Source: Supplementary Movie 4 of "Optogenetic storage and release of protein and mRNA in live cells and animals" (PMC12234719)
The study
The authors build RELISR, a synthetic condensate system based on the blue-light-sensitive protein PixD and its partner PixE, and test it with protein or mRNA cargo in cells and animals. Protein-RELISR (VHHGFP-DsRed-PixD with SNAPtag-PixE) carries a nanobody that binds GFP-tagged cargo.

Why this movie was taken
It tests the system with a signalling cargo, EGFP-Vav2. Vav2 is a guanine nucleotide exchange factor that interacts with Rac1; the construct has a membrane-localising tail. The cell is an NIH3T3 mouse fibroblast. Panels: top left, merge (DsRed magenta, EGFP-Vav2 green, iRFP682-LifeAct blue, an actin label); top right, DsRed; bottom left, LifeAct; bottom right, EGFP-Vav2. Single channels are inverted (dark = signal). Confocal imaging every 15 s, with 30 min of 488-nm illumination. EGFP was imaged only during illumination, so a blank EGFP panel at other times means no acquisition. The printed counter has no clear unit. Scale bar 10 µm; the file ends on a frame with empty panels.

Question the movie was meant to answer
Do the distributions of the DsRed and EGFP-Vav2 signals, and the shape of the cell, differ with and without blue light?

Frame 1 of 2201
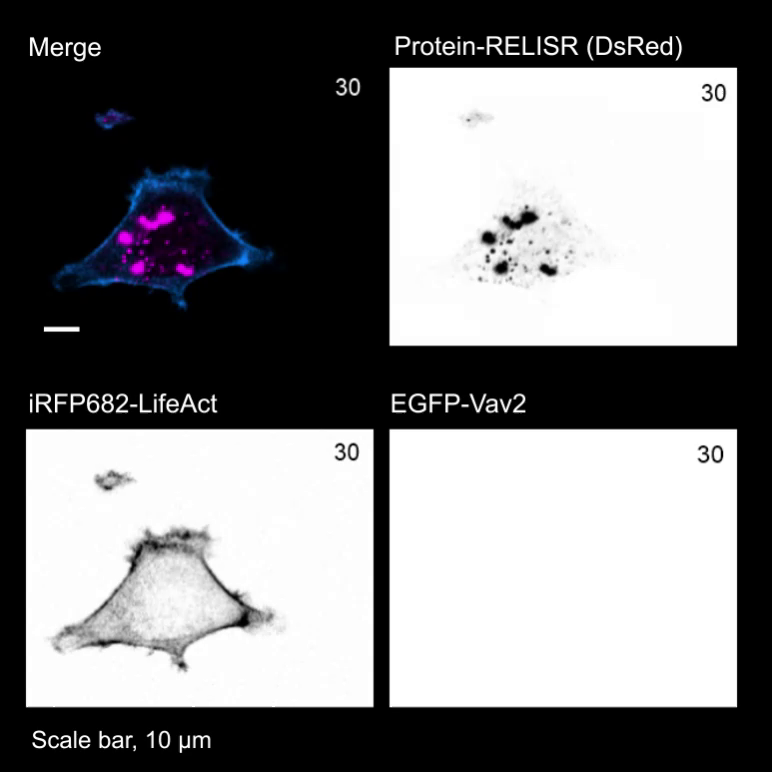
The fibroblast is in its dark state, with most of its RELISR scaffold held in condensates. DsRed is concentrated in several clumps a few micrometres across and many small puncta, with only a faint dispersed pool. In the cyanobacterial system these proteins come from, PixD and PixE assemble into large complexes in darkness, and blue light drives them apart; tetrameric DsRed probably adds to the multivalency that builds condensates here. The anti-GFP nanobody fused to the scaffold should hold EGFP-Vav2 inside them, away from the plasma membrane. That is still an inference, because the blank EGFP panel means the cargo was not imaged, not that it is absent.

Vav2 loads Rac1 with GTP, and in fibroblasts active Rac1 promotes Arp2/3-driven branched actin and lamellipodia. The experiment asks whether light dissolves the condensates, frees Vav2 to reach the membrane through its tail, and so changes cell shape, and whether darkness reverses this.

For now the cell is compact and angular. LifeAct marks cortical actin along smooth, inward-curving edges, probably under tension between adhesive corners, with short protrusions at those corners and a ruffled, spiky margin along one side. Some protrusive activity therefore exists before light, and it is the baseline for any Vav2 effect.

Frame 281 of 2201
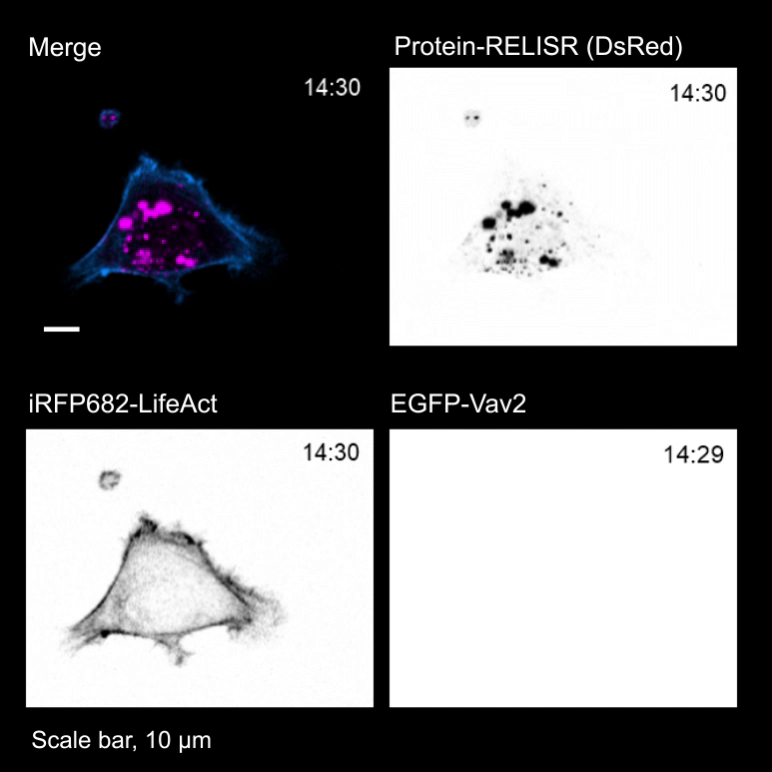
The fibroblast stays in its dark state, and RELISR remains condensed: the DsRed clumps and puncta persist up to 14:30 on the counter, with no rise in the dispersed pool. The network is not static. Both lower clumps loosen at about 4:30; the left one is compact again at 8:30 and a cluster of small puncta from 10:30, while the right one is whole again by 12:30. Such reversals within minutes fit loosely joined bodies that rearrange or drift through the confocal plane better than steady fragmentation. The upper clumps shift about 3 µm toward the ruffled margin. The cargo is still unimaged.

The actin cortex remodels meanwhile. Ruffles that were mostly confined to the upper margin spread down the adjoining edge, which had been smooth, and a faint fan of LifeAct broadens at the right corner. The left corner draws inward late in the interval, trailing thin strands that are probably retraction fibres. The cell is therefore shifting its protrusions, perhaps repolarising, through endogenous Rac activity or leaked Vav2. Any light response must exceed this baseline.

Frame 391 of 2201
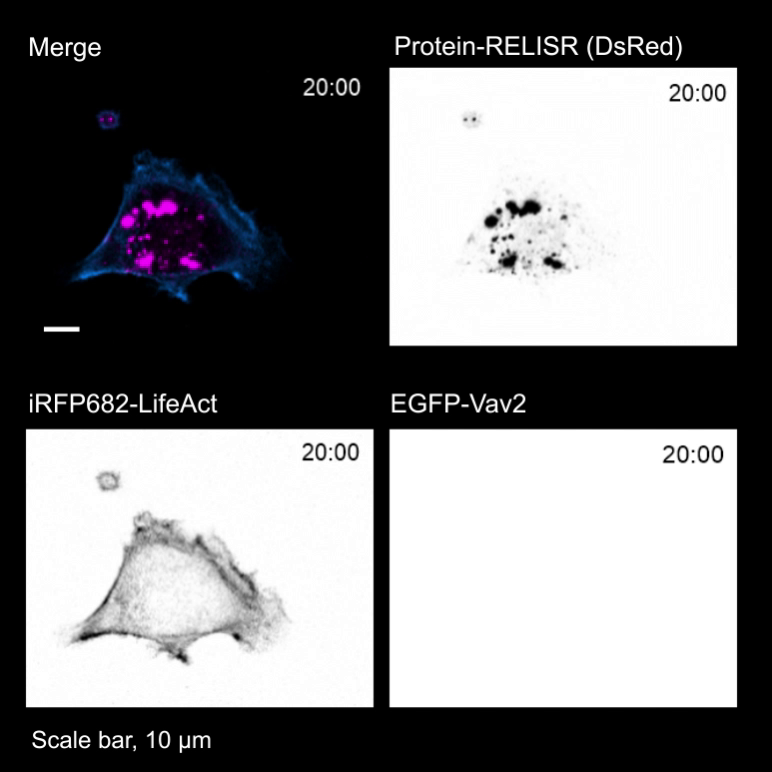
The fibroblast is still in its dark state and RELISR stays condensed, with no rise in dispersed DsRed. The lower-left puncta have gathered into a compact clump again, further support for a loose aggregate that rearranges or moves through the focal plane rather than one that is dissolving. EGFP-Vav2 is still not imaged, so its retention remains inferred.

The actin edge meanwhile runs through a protrusion cycle. A thin, LifeAct-poor sheet fans out from the right corner until about 17:00–18:00 and extends up the adjoining edge. Actin-dense folds replace it along that edge by 20:00, while a faint sheet remains at the corner. This fits a lamellipodium that spreads, adheres only in part and ruffles back where it does not, a common sequence in fibroblasts. Rac-driven Arp2/3 assembly is probably involved, although Rac activity is not measured. The cell body and its concave edges hardly move, yet the spread area still rises by about 9% (roughly 1,445 to 1,580 µm²). Slow spreading at this edge is therefore part of the dark baseline.

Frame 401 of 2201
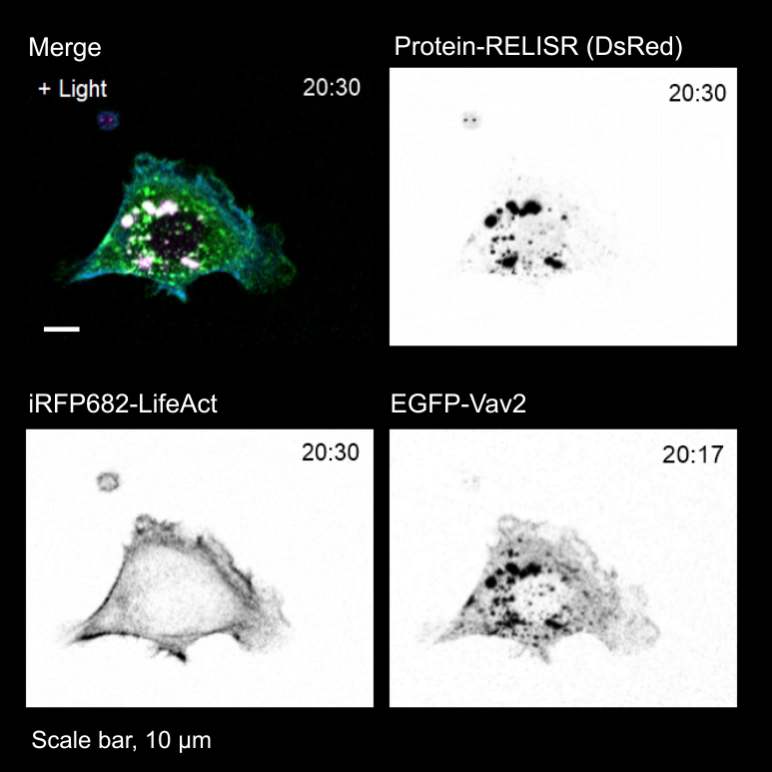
Blue light is now on, and the first EGFP-Vav2 image supports the retention inferred earlier: Vav2 is concentrated in the same perinuclear clumps and puncta as DsRed, as expected if the scaffold's nanobody holds it. The capture is incomplete, however. Vav2 also fills the cytoplasm diffusely, is weaker over the probable nucleus, and outlines the ruffles, consistent with some of it reaching membrane through its tail. Some puncta look richer in Vav2 than in DsRed.

The DsRed condensates have barely changed, so RELISR has not visibly dissolved yet, and the Vav2-rich ruffles carry almost no DsRed, just as in darkness. Light does not open the nanobody bond, so newly released Vav2 should bring scaffold with it. The Vav2 at the edge is therefore probably cargo that was never captured, although without a dark EGFP image early release cannot be excluded. Dark leakage would make a Vav2 contribution to the earlier ruffling more plausible.

LifeAct shows little change in cell shape. Vav2 reveals a broad, actin-poor sheet at the right corner, so the lamellipodium there is wider than LifeAct alone showed.

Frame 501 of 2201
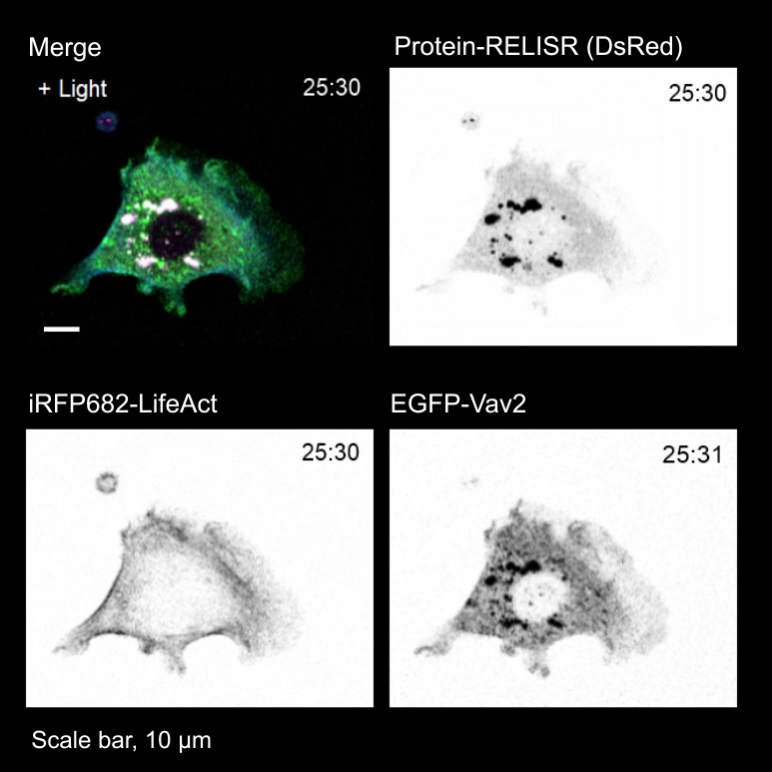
RELISR is now partly dissolving. Dispersed DsRed begins to rise at 21:00–21:30, within about a minute of light on, and fills the cytoplasm by 25:30, while many small puncta fade; the largest clumps persist and shrink only slightly, perhaps because they are denser or exchange more slowly. Isolated PixD oligomers come apart in under a second (PMC5899715), so exit from packed condensates probably sets this pace. The dispersed scaffold stays out of the nucleus, probably because its complexes are too large to pass the pores.

Cytoplasmic Vav2 rises by 22:00 and then holds. Light acts on PixD–PixE, not on the nanobody, so released Vav2 probably travels still bound to DsRed-PixD. Ruffles that carried almost no DsRed at 20:30 gain it from 22:00 while their Vav2 and LifeAct change little, so this is not signal spilling over from those channels. The diffuse Vav2 at 20:17 was probably mostly uncaptured cargo.

The fibroblast then spreads. From about 23:00 its ruffled side opens into a broad, Vav2-containing lamellipodium that soon exceeds the dark-state fan, and small lower and left protrusions lengthen. Spread area grows at about 80–90 µm² per minute, three to four times the late dark rate. Cortical LifeAct bands weaken while total LifeAct stays constant, which points to actin redistribution, not bleaching. Dispersal precedes spreading by one to two minutes, which fits Vav2–Rac1–Arp2/3 signalling, but an endogenous protrusion cycle could contribute.

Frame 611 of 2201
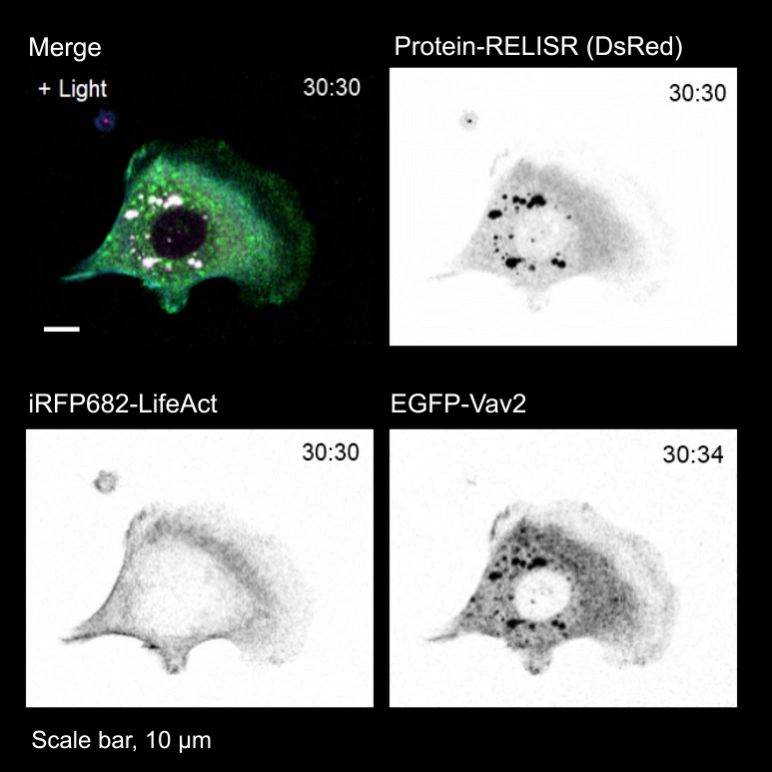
RELISR dissolution slows without stopping, while the fibroblast keeps reorganising. DsRed near the nucleus levels off by about 28:00–30:00, but scaffold continues to spread into the growing front, and the large clumps shrink: the area of bright condensate falls from about 76 to 62 µm² as the upper chain breaks into rounder bodies. They still hold Vav2, so release is incomplete. Other Vav2 puncta contain little DsRed; these are probably endomembranes bound through the membrane tail, rather than condensates.

The ruffled upper margin first folds vigorously (26:30–28:00), then mostly flattens. By 30:00 it joins the right-hand fan in one broad lamellipodium, leaving a curled ruffle at the upper left. Vav2 lines its rim, with much fainter DsRed there, consistent with some Vav2 arriving still bound to scaffold. LifeAct forms a broad band behind this thin sheet, probably the lamella boundary where actin is reorganised by myosin.

The left process meanwhile narrows and its tip draws inward slightly, so the cell is polarising toward the fan. This sustained, merged front outlasts the dark-state fan, strengthening the case for Vav2–Rac1 signalling, though Rac1 activity remains unmeasured.

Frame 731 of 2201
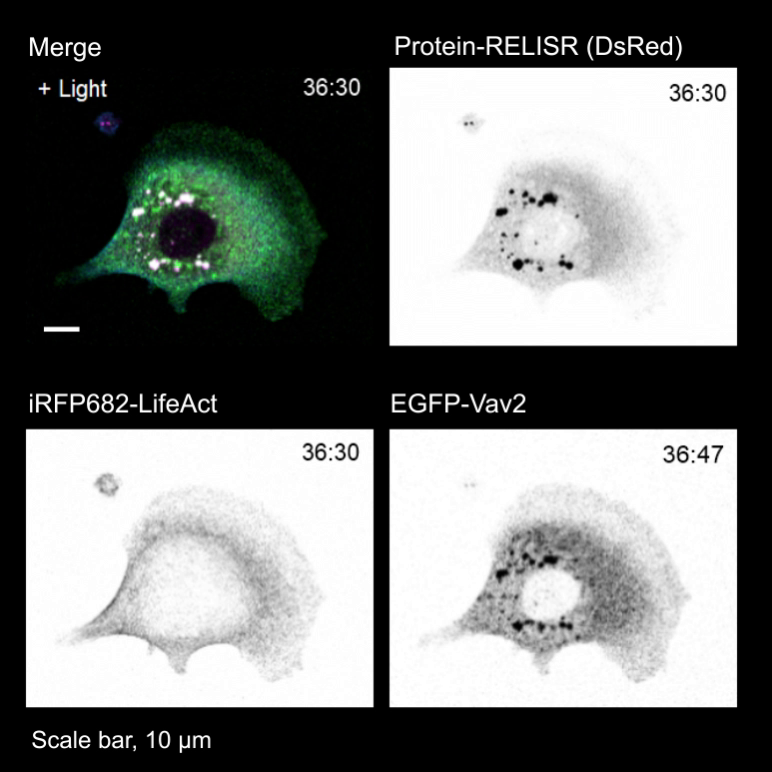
The fibroblast consolidates its Vav2-associated front into one smooth, fan-shaped lamellipodium while RELISR keeps dissolving slowly. DsRed near the nucleus is steady, but dispersed scaffold fills the enlarging front, bright condensates shrink a little further (about 62 to 58 µm²), and the area of Vav2-bright clumps falls by about a quarter. Larger perinuclear clumps still hold Vav2. Spread area grows by roughly 10% while Vav2 near the nucleus falls slightly, so continued signalling from Vav2 already free is probably enough, topped up by slow release.

Small Vav2- and LifeAct-rich ruffles appear along the right edge around 32:00–32:30, then flatten. The curled upper-left ruffle lasts until about 35:00 and has merged into the sheet by 36:00, while a lobe pushes out at the lower right. Fewer folds and more spread area suggest the new membrane now adheres better, although adhesions are not labelled. The LifeAct band behind the sheet becomes broader and more diffuse while total LifeAct is unchanged, so the lamellar actin is being redistributed.

The lower foot thins to a spike, but the left tip spreads again into a faint fan, so its earlier inward movement was not sustained tail retraction.

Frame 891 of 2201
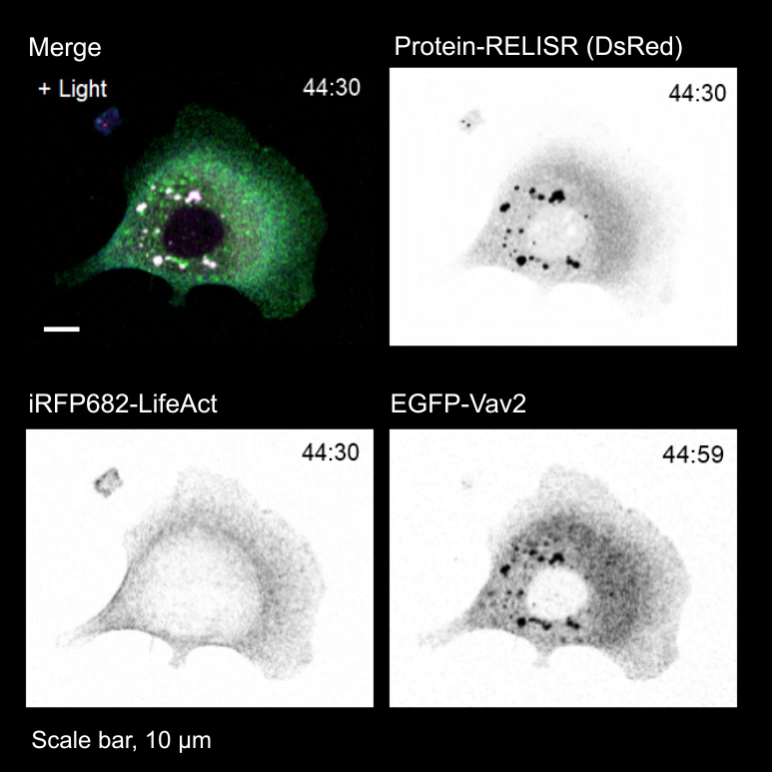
The fibroblast holds its Vav2-associated front in place while redistributing where it grows, and RELISR dissolution has nearly levelled off. The upper sheet advances roughly 5 µm over the interval, fastest before 42:00, and from about 39:30 rounds into a blunt lobe, whereas the right edge hardly advances. The single smooth arc thus becomes lobed, with a shallow notch between the lobes. Short Vav2-rich ruffles flare at the upper edge (38:00), near the notch (42:00) and at several points around 43:30, then mostly subside by 44:30. Such brief folds suggest local cycles of protrusion and lifting within a persistent lamellipodium; membrane folding alone could raise the Vav2 signal there.

The nucleus and neighbouring condensates shift about 2 µm toward the right-hand front while the left tip stays put, so the cell body is slowly following its front without the tail releasing. Actomyosin pulling from the lamella could do this, though force is not measured. The large DsRed clumps still hold Vav2 and shrink only slightly, so a light-resistant fraction remains.

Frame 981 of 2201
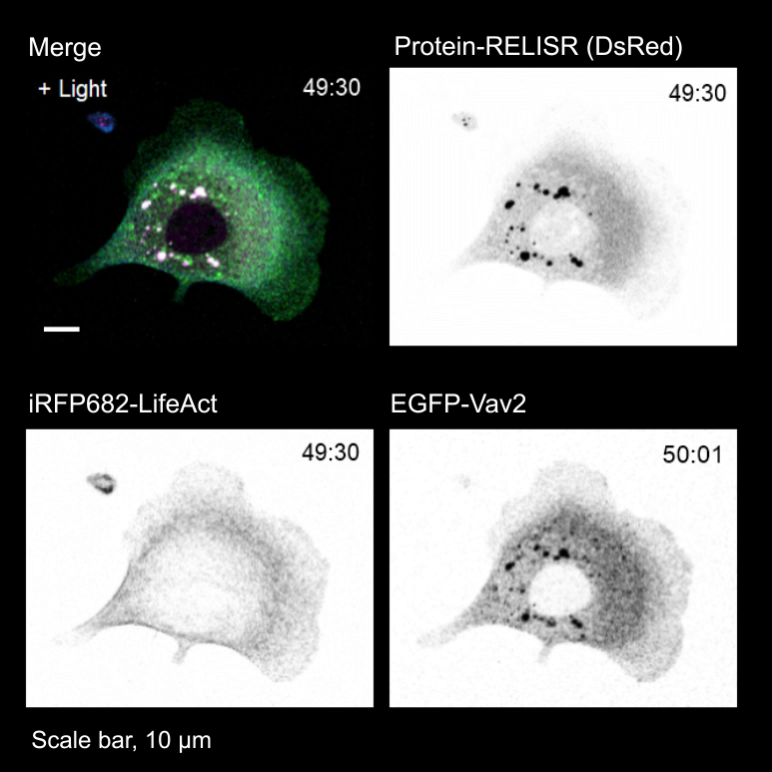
The fibroblast keeps its broad Vav2-associated front but breaks it into more distinct lobes, while RELISR stays on its partly dispersed plateau. At 45:30 ruffles rich in Vav2 and LifeAct rise on both sides of the shallow notch, then subside by 46:30. The edge there ends up further back, so the notch deepens as the upper lobe edges outward, and the right margin becomes scalloped by 49:30. Local lifting and withdrawal of poorly attached membrane probably explains this, with neighbouring segments still adhering. Net spreading has therefore slowed, perhaps limited by membrane tension or adhesion rather than by Vav2 supply.

A faint DsRed trace marks the same ruffles, again consistent with some Vav2 carrying scaffold, although folding would also concentrate cytoplasm.

The nucleus and surrounding condensates move another 1–2 µm toward the upper-right front while the left tip stays anchored, extending the slow cell-body advance without tail release. The large clumps persist and retain Vav2.

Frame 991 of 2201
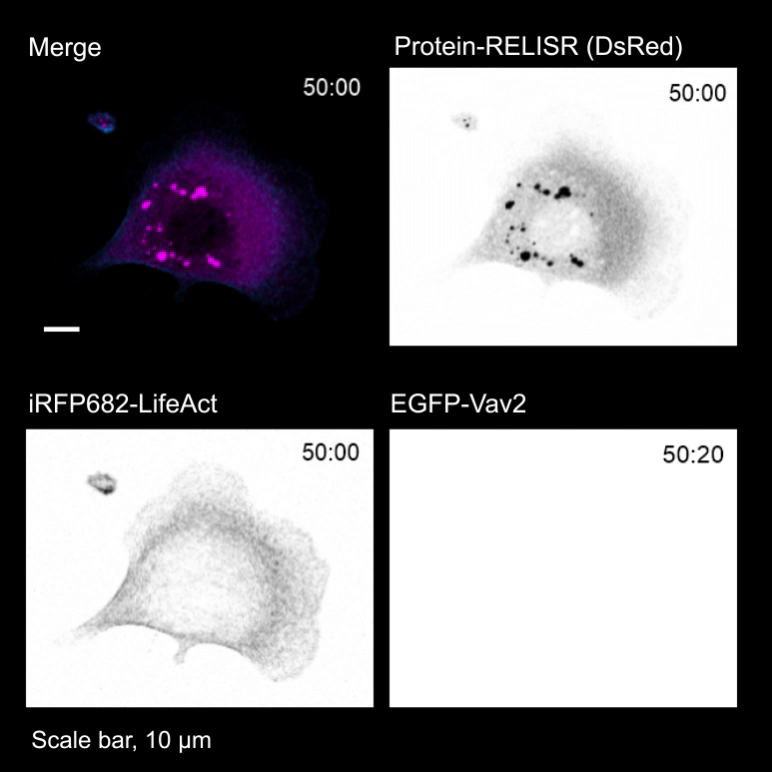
The fibroblast has just returned to darkness, and neither RELISR nor cell shape has visibly responded yet. At 50:00 dispersed DsRed still fills the cytoplasm and the same perinuclear condensates persist, without a clear gain in small puncta. LifeAct still outlines the lobed front, its notch and the anchored left tip. The blank EGFP panel means Vav2 is no longer imaged, not that it has left the membrane.

This is effectively the end point of the light phase. PixD's photoactivated state is known to decay within seconds to minutes in the dark, after which it can bind PixE again, but condensates must then regrow as scaffold diffuses and meets. The surviving clumps could seed that growth. If recapture works, dispersed DsRed should fall first; the lamellipodium should retreat later, because active Rac1, branched actin and adhesions must also turn over. Vav2 already bound to scaffold should be recaptured with it, although membrane anchoring may slow this.

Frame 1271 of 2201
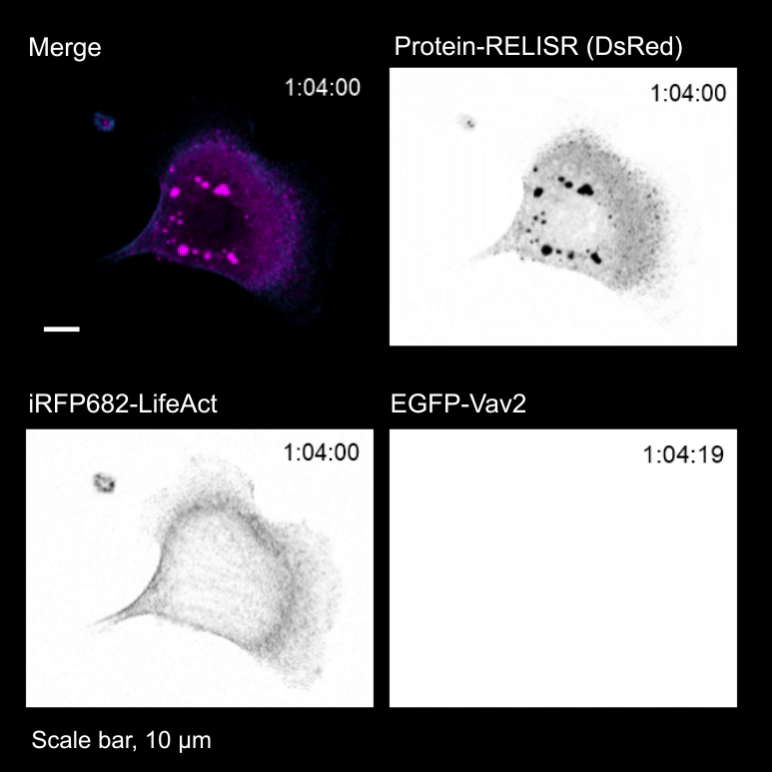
RELISR begins to re-form in the dark, but only after a lag. Dispersed DsRed first turns grainy at about 54:00–55:00, four to five minutes after light off; distinct fine puncta stand out by 59:30, and by 1:04:00 they are about three times as numerous as the background count in light, mostly in the cytoplasm behind the lamellipodium. PixD recovers in seconds to minutes elsewhere (PMC5899715), so slow assembly, or clusters too small to resolve, probably explains the delay. Surviving clumps are therefore not the only sites of growth. Membrane-bound Vav2 may concentrate scaffold near the front, though it is unimaged. Much DsRed remains dispersed, so reassembly is partial.

The fibroblast keeps its lobed lamellipodium, so front retreat has not followed recapture yet. Instead it migrates: the nucleus and clumps advance roughly 5–6 µm and the front about 3 µm, while the lower foot withdraws by 54:30. The rear narrows to a thin tail whose faint tip moves about 5 µm inward, and this loss of rear area lowers the spread area by about 7%. LifeAct sharpens along the concave rear edges and behind the front, consistent with actomyosin contraction pulling the body forward as earlier signalling persists.

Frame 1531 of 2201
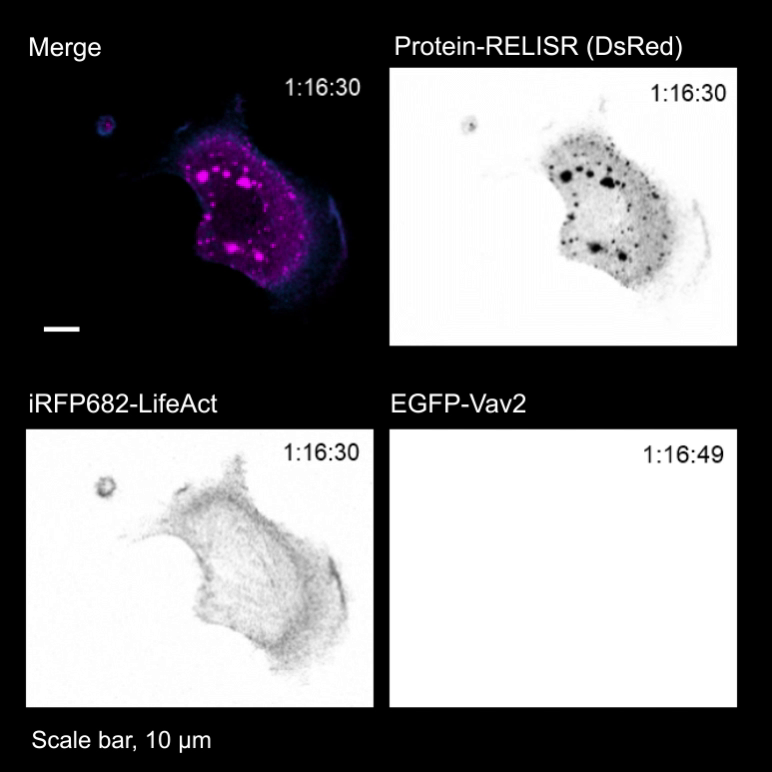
RELISR continues to reassemble in the dark. The fine puncta seen at 1:04:00 become fewer but larger, more distinct bodies by 1:10:30, and they line the cytoplasm behind the front by 1:16:30. This fits continued scaffold recruitment plus coalescence. Substantial DsRed remains dispersed, so recapture is still incomplete, and Vav2's share is unknown.

The fibroblast now releases its rear. The tail thins until 1:12:30 and is gone by 1:13:30, leaving a concave, crescent-shaped back. A rear condensate moves forward 5–6 µm between 1:12:30 and 1:14:30, fastest at about 2 µm in 30 s as the tail goes, and two to four times as far as its neighbours. Stored tension recoiling as the tail adhesion fails would do this. Actomyosin contraction probably drives the release, and LifeAct streaks realign along the cell's new long axis.

The front responds unevenly. Its right edge advances until about 1:12:30 and then stops. The upper lobe spreads and ruffles until 1:12:30, then narrows to thin projections, while the right sheet persists and raises a long LifeAct-rich ruffle. Spread area drops by nearly a fifth, which is consistent with falling Vav2–Rac1 signalling, but tail release is also normal in migrating fibroblasts.

